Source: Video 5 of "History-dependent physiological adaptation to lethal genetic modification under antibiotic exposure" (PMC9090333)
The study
The authors use blue light to switch on a split Cre recombinase (PA-Cre) that can cut out a chloramphenicol resistance gene (cat) from the E. coli chromosome, and follow single cells for days in a microfluidic "mother machine" to see how they respond to the deletion under the antibiotic.

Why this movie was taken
It follows strain YK0136, which carries a removable, untagged cat gene and two tagged ribosomal proteins: RplS-mCherry (red, 50S subunit) and RpsB-mVenus (green, 30S subunit). These are merged with phase contrast (grayscale). cat itself is not fluorescent, so its loss is not directly visible. The medium contains 15 µg/mL chloramphenicol throughout. Blue light is on from -30 to 0 min (marked "+ BL") and deletes cat in only some cells. One narrow growth channel is shown; the authors track the cell at its closed end. The printed clock runs from -160 to 4400 min; fluorescence was taken every 10 min. Scale bar 5 µm.

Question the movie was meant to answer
Do growth and the relative levels of the two ribosomal proteins change after blue light under chloramphenicol, and if so, how over time?

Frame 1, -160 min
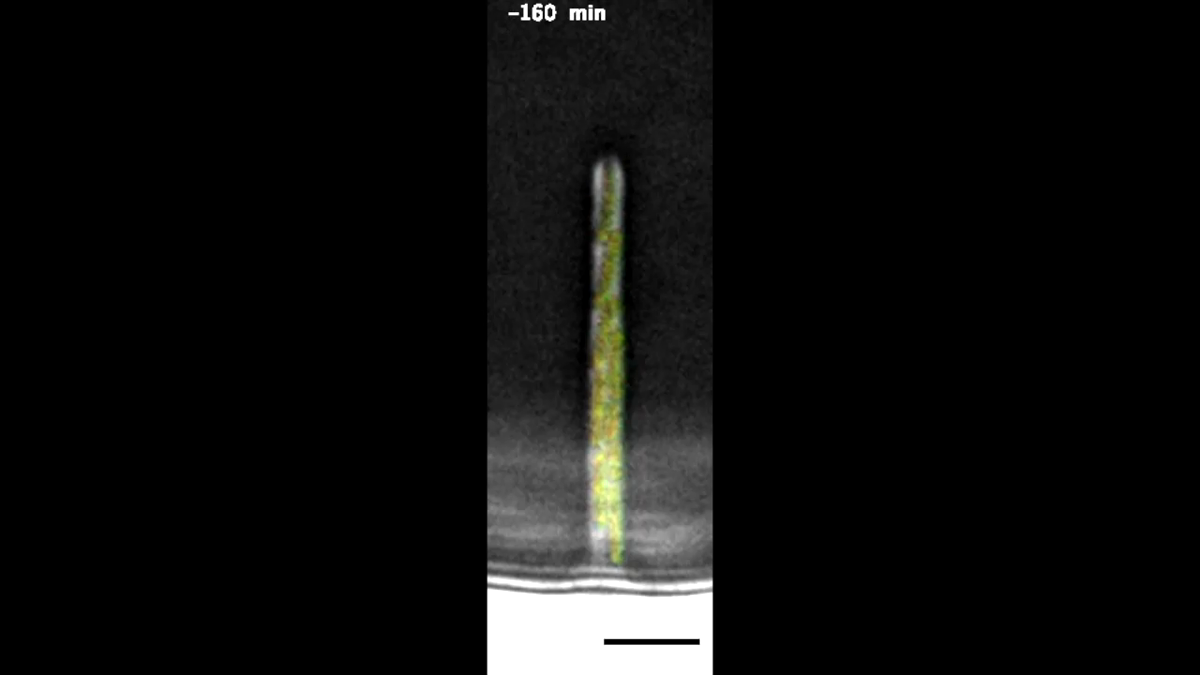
A single file of *E. coli* fills a dead-end growth channel about 20 µm long, fed by medium diffusing in from the open end. As the cells grow and divide, they push their sisters out into the flow, while the cell at the closed end stays and can be followed for days. The medium already contains chloramphenicol, which binds the 50S subunit and blocks peptide bond formation. These cells should withstand it because the *cat* enzyme acetylates the drug and inactivates it. Blue light, still 130 min away, will reconstitute PA-Cre and excise *cat* in some cells. The enzyme already made will then remain until growth dilutes it or it decays, so any effect on translation should probably be delayed.

RplS-mCherry and RpsB-mVenus report the 50S and 30S proteins, whose synthesis is normally coordinated so that the subunits match. Here both signals overlap along nearly the whole file with neither clearly dominating, which fits balanced ribosome content in resistant cells. The fine mottling is mostly noise in weak signal, not resolved ribosome clusters, and the dimmer stretch at the closed end cannot yet be read as a physiological difference. The packed channel suggests active proliferation, but one frame cannot show growth; this is the baseline.

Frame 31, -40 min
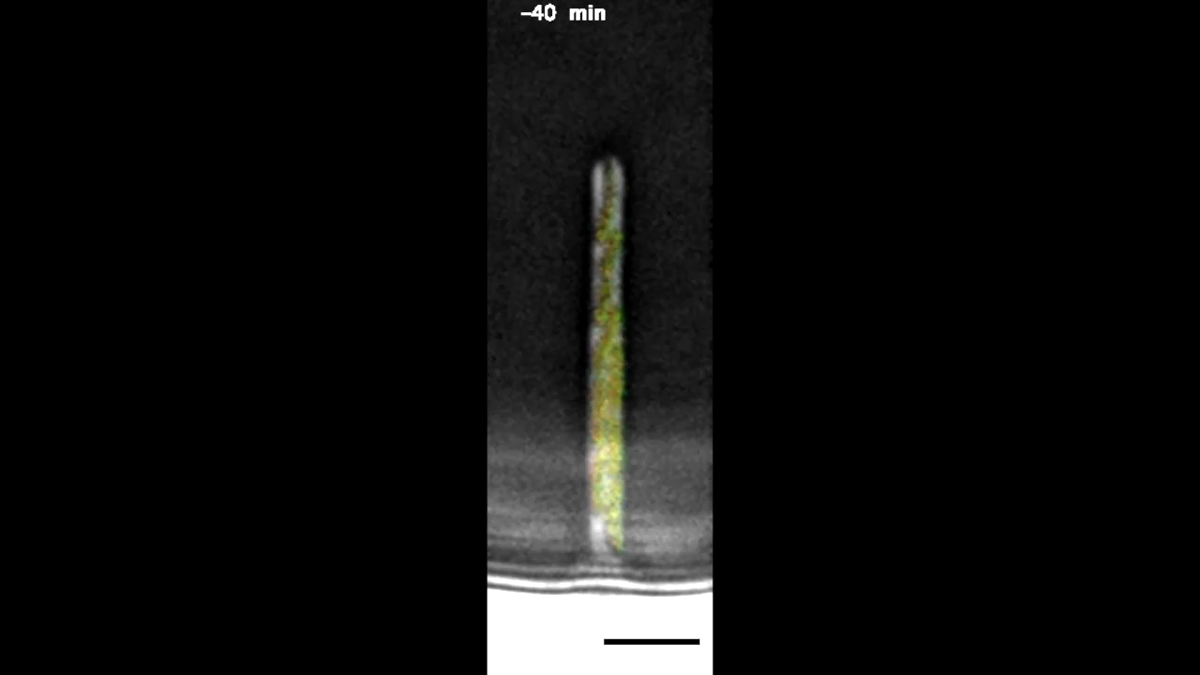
The resistant cells keep growing quickly before the blue light, so *cat* is evidently still protecting translation at 15 µg/mL chloramphenicol. The outermost cells extend toward the channel mouth between -150 and -100 min, the file's end falls back by about -80 min as outer cells are lost to the flow, and it has advanced again by -40 min. The pattern of cells and gaps stretches by roughly 7-10% every 10 min where successive images match well, which implies a doubling time of about 75-100 min. Cells swing and slide between images, so this is approximate, but it sets the pace for judging any later slowing.

RplS-mCherry and RpsB-mVenus still overlap throughout, with no lasting shift toward either, which suggests that the 50S and 30S proteins are being made in step as growth dilutes them. The dimmer closed end persists, but background brightening toward the mouth exaggerates the contrast, so it does not establish lower ribosome content. Excision of *cat* should not begin until illumination starts in 10 min, so this remains the resistant baseline.

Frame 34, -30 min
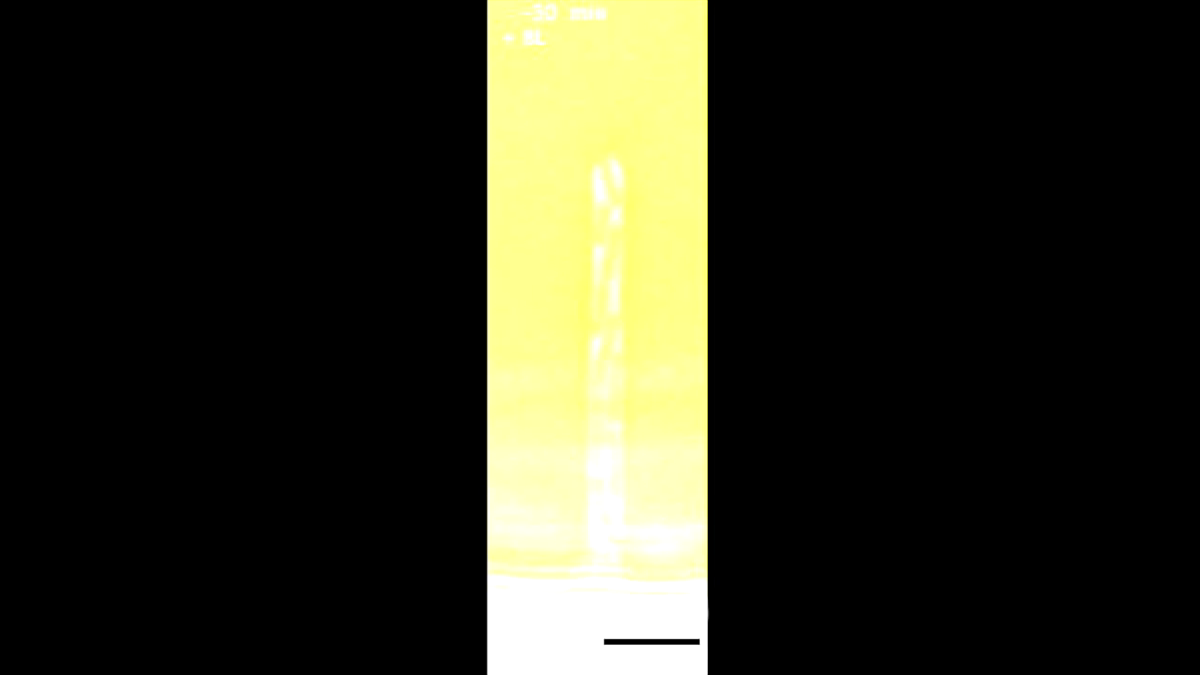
Blue light has just come on, so the cells are entering the window in which *cat* can be excised. In PA-Cre systems generally, light-sensitive domains on the two Cre halves pair when illuminated. The rebuilt recombinase then joins two lox sites and cuts out the DNA between them. Success probably varies from cell to cell with the amount of PA-Cre and the number of chromosome copies carrying *cat*, which would explain why only some cells lose it.

Nothing here shows recombination or a ribosomal response. The illumination floods cell-free areas as strongly as the channel, so the brightening does not report RplS-mCherry or RpsB-mVenus, and the subunit balance cannot be judged. The channel still shows cell-like internal structure up to its closed end, but growth over these 10 min cannot be measured. Any cell that does lose *cat* should still hold the enzyme it has already made, so translation would probably remain protected for now.

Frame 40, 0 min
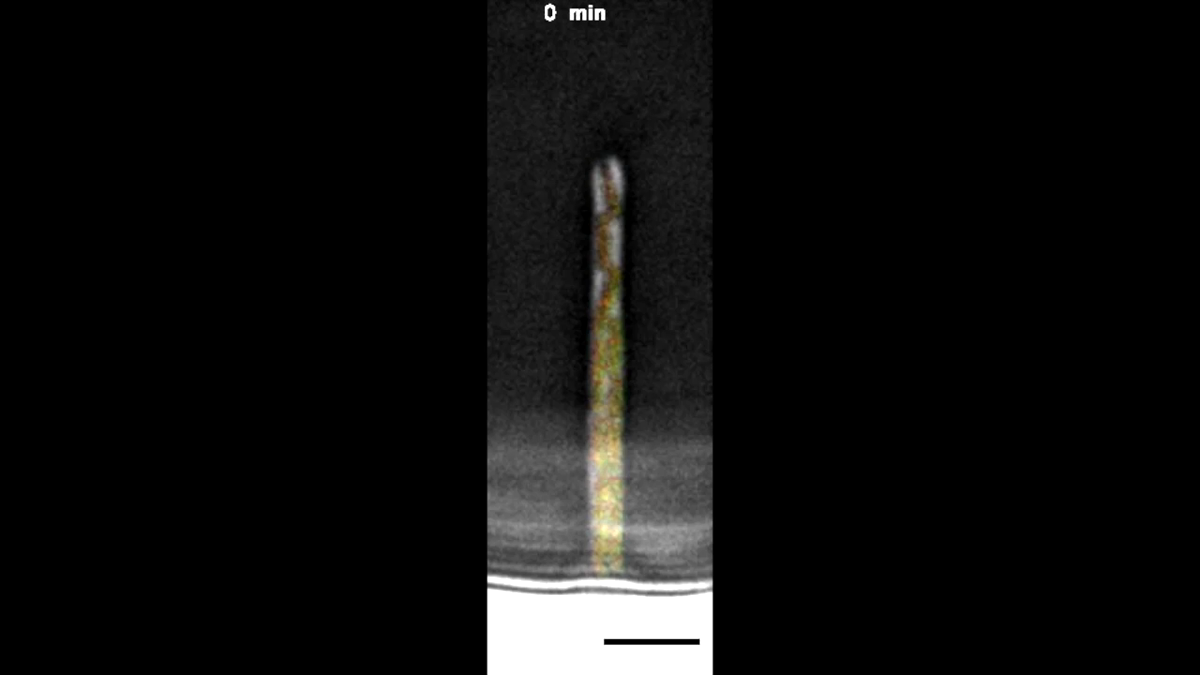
The cells keep growing through the blue-light pulse, so any *cat* excision has not visibly stopped translation. Near the closed end, the cells are narrower than the channel and lie in a zigzag, with pale gaps beside them. Between -30 and 0 min, the gaps beyond the first cell shift by roughly a micrometre or more toward the mouth and some lengthen, while the end cell stays in place. This fits cells elongating and pushing their neighbours outward, though some of the shift could be sliding or reorientation.

With the light off, PA-Cre should probably fall apart and stop cutting. Cells that lost *cat* would still hold the enzyme they made earlier, so they cannot yet be told apart from resistant sisters.

The whole file now leans toward RplS-mCherry, because RpsB-mVenus is about a third weaker than at -40 min while RplS-mCherry has fallen only slightly. So uniform a change within 30 min is unlikely to be new ribosome regulation in cells that differ in *cat*. More probably the strong blue light, which mVenus absorbs far better than mCherry, has bleached part of the RpsB-mVenus.

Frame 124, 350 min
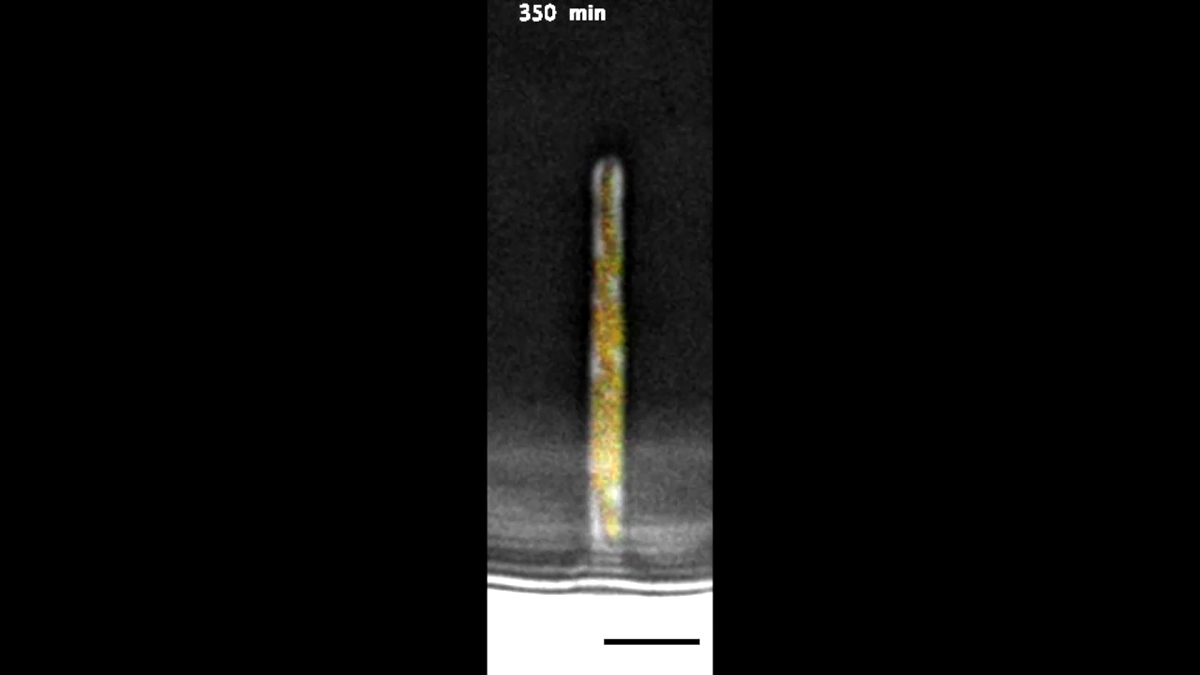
The cells are still growing almost six hours after the pulse, but growth has slowed and ribosomal proteins are now building up, probably as *cat* loss starts to tell. A feature near the closed end moves outward from about 3.5 µm at 280 min at a pace that doubles its distance in roughly 2-2.5 h, compared with about 1.5 h before the light. Outer cells are still lost repeatedly.

RpsB-mVenus recovers within 30-60 min of the pulse and is relatively strong at 70-120 min, as expected if new protein replaces a bleached pool. Both signals stay below their pre-light level until about 260 min. They then climb together through the whole file, and RplS-mCherry climbs further: by 330-350 min its ratio to RpsB-mVenus is about 1.4 times the pre-light value, including in the dim closed-end cell.

If these cells share a *cat*-deleted ancestor, growth would have diluted the inherited enzyme, letting chloramphenicol reach the 50S. Partial translation block generally raises ribosome content while growth slows (PMC7483510), and RplS and RpsB come from separate operons, so their output could diverge. Excision remains inferred. Slower growth also lets more mCherry mature, which could contribute to an early tilt.

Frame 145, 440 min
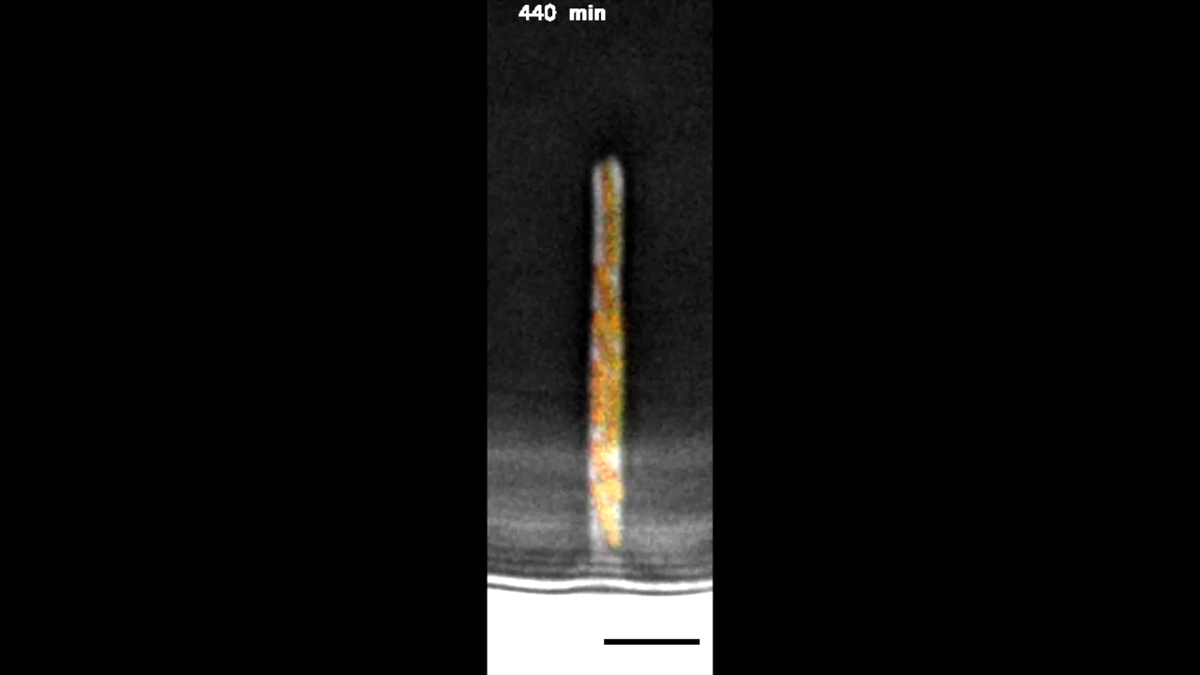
The cells' ribosomal reporters are moving further out of step while growth slows, as expected if *cat* was deleted and the inherited enzyme is running out. RplS-mCherry goes on climbing, but RpsB-mVenus stops rising at about 380 min and begins to fall. By 420-440 min the ratio is nearly twice its pre-light value and is the same in the closed-end, mid-file and outer cells. A shared shift fits sisters descended from one deleted ancestor, though excision remains inferred.

Growth has not stopped. The outermost cells reach the mouth at 380 min and are gone by 390-410 min, and the file edges outward again by 440 min. The boundary of the closed-end cell moves from about 4.2 µm at 400 min at a pace that implies doubling in roughly 3 h, so slowing and imbalance are developing together.

Chloramphenicol reaching the 50S probably disturbs the coordination of the two proteins' synthesis. S2, the RpsB protein, is among those that bind leaders of ribosomal protein mRNAs (PMC7247131), so feedback on its own operon could make RpsB output lag behind RplS. mCherry takes about an hour to mature in *E. coli* (PMC3796512), so slower growth could raise its signal somewhat, but would not lower RpsB-mVenus.

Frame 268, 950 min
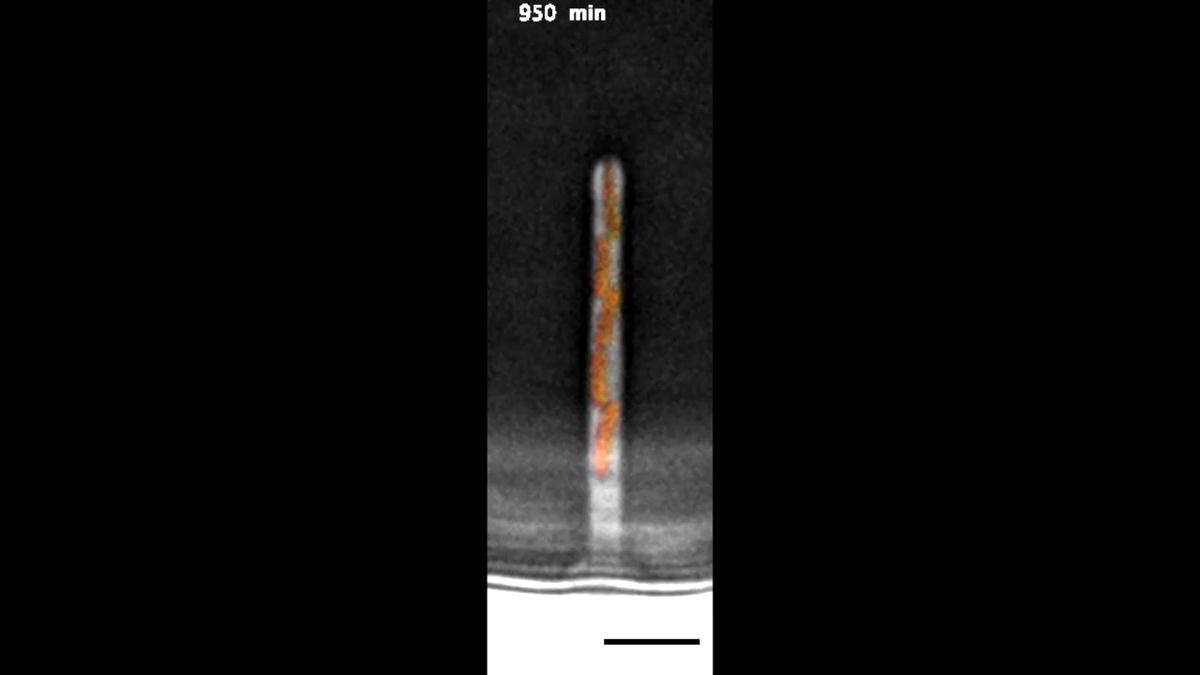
The cells now show a sustained ribosomal imbalance, with RplS-mCherry increasingly dominating RpsB-mVenus from the closed-end cell outward. The ratio rises from about twice the pre-light value at 440 min to 2.5-2.7 times by 830-950 min. RplS-mCherry levels off by about 480 min and stays high, so the later deepening comes mainly from RpsB-mVenus falling. Chloramphenicol-bound ribosomes may be making too little RpsB to keep pace with its dilution, although excision of *cat* is still inferred.

Growth continues but has clearly slowed. Boundaries between cells drift outward at a pace that implies doubling in about 5-6 h between 530 and 700 min, and nearer 8 h between 700 and 850 min, against about 3 h around 440 min. Outer cells are still lost, most visibly after 570, 690, 730, 900 and 940 min. Between 740 and 850 min the file's end advances from about 18 to 22 µm without a loss, and at 950 min it lies near 16.5 µm.

By 950 min the cells are distinctly slender and staggered, with wide gaps beside them. Slower-growing *E. coli* are often thinner, which would fit, although losing outer neighbours may also have relieved crowding.

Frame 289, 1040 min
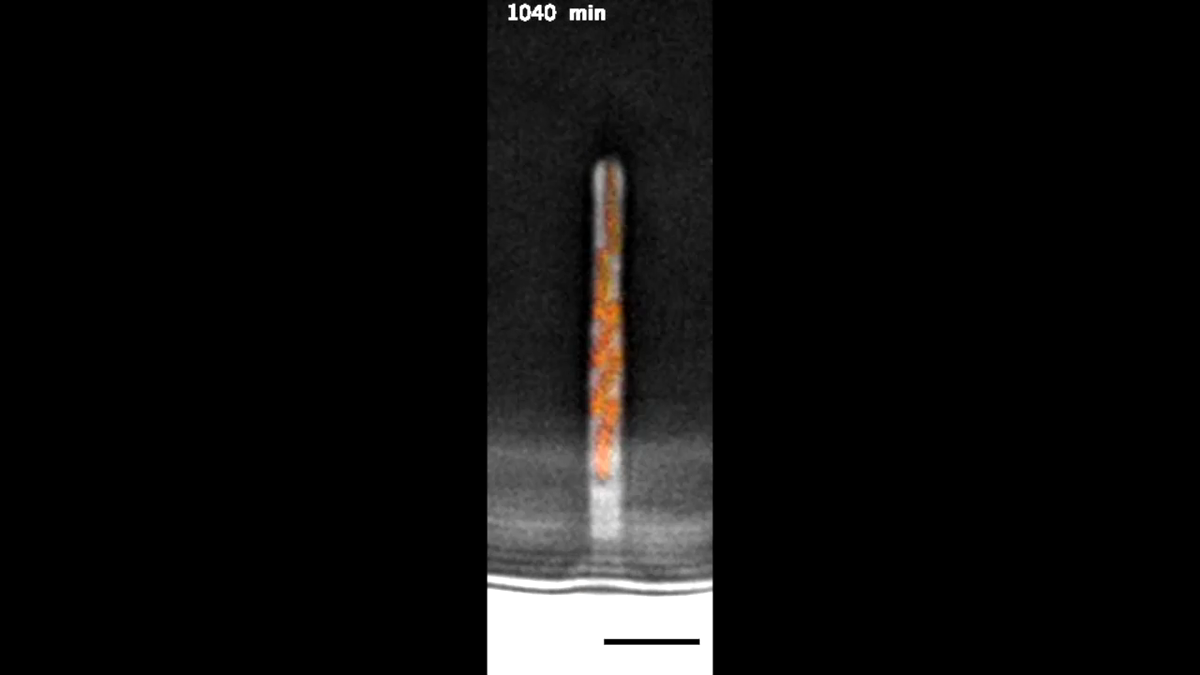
The cells are still growing, but slowly, and this growth now packs the file more tightly instead of lengthening it. The outer end hardly moves, while the junction between the closed-end cell and its neighbour shifts outward by a little under 1 µm. If that reflects elongation, the end cell gained only about a fifth of its length in 90 min, which implies doubling in roughly 6 h and agrees with the slowing already seen.

Mid-file, two cells or future daughters lie end to end along one wall until 960 min. By 980 min they are offset, with the outer one tilted across the channel, and later the gaps beside them narrow. A recent division probably let the daughters swing past each other as growth from within compressed the file.

RplS-mCherry still dominates, at about 2.8 times the pre-light ratio, and the skew has changed little over these 90 min in the inner cells or elsewhere. Subunit protein synthesis therefore shows no sign of rebalancing, and at this growth rate dilution could shift the ratio only slightly. The brighter mid-file signal partly reflects side-by-side packing, so it does not establish higher ribosome content per cell.

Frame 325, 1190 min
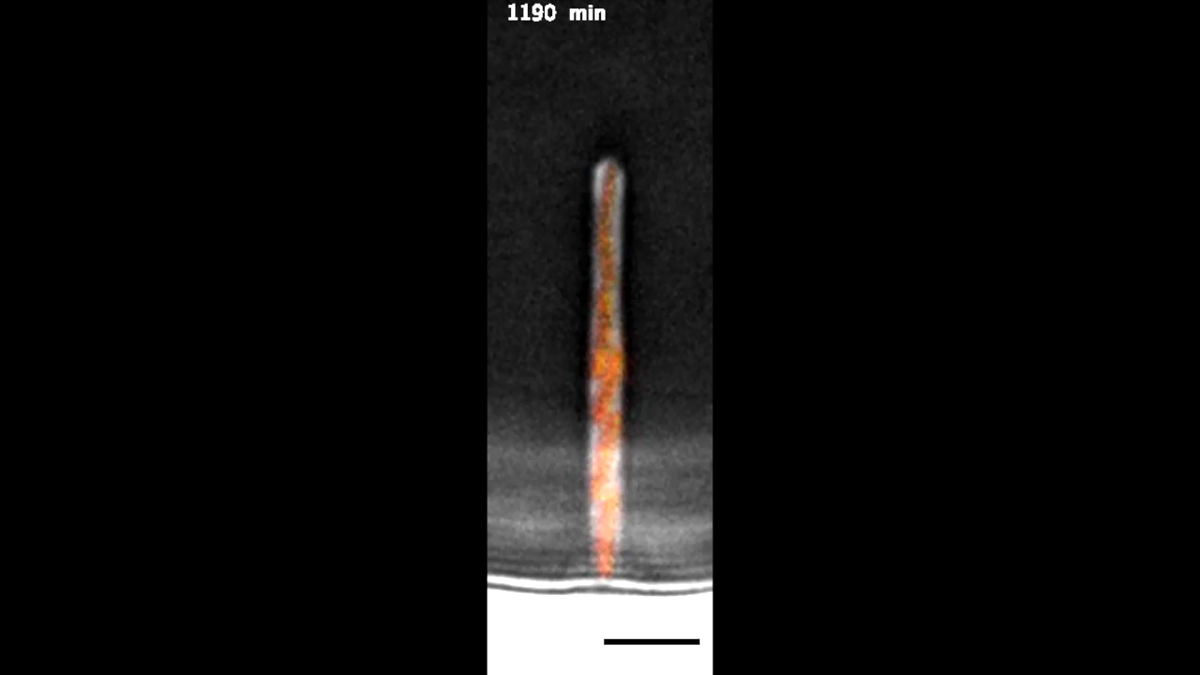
The cells are still growing, and their growth lengthens the file again rather than packing it. Its outer end advances about 5 µm, mostly in small steps, and reaches the mouth by 1190 min, with no cell visibly lost. The closed-end cell contributes directly, as its junction with its neighbour moves outward by about 2 µm, roughly 40% of its starting length. If that is all elongation, its length would double in roughly 5 h, so translation is strongly limited but not blocked. Relaxed packing may account for some of the file's advance.

RplS-mCherry still dominates throughout, and its ratio to RpsB-mVenus creeps up to about three times the pre-light value, including in the closed-end cell. RpsB-mVenus falls faster than RplS-mCherry, so dilution by growth is probably outpacing RpsB synthesis. The cells appear to be sustaining slow growth despite skewed subunit protein levels, perhaps because some 50S subunits remain free of chloramphenicol and residual *cat* enzyme is still clearing the drug. The movie cannot separate the two. The closed-end cell has become long, but a septum within it cannot be resolved.

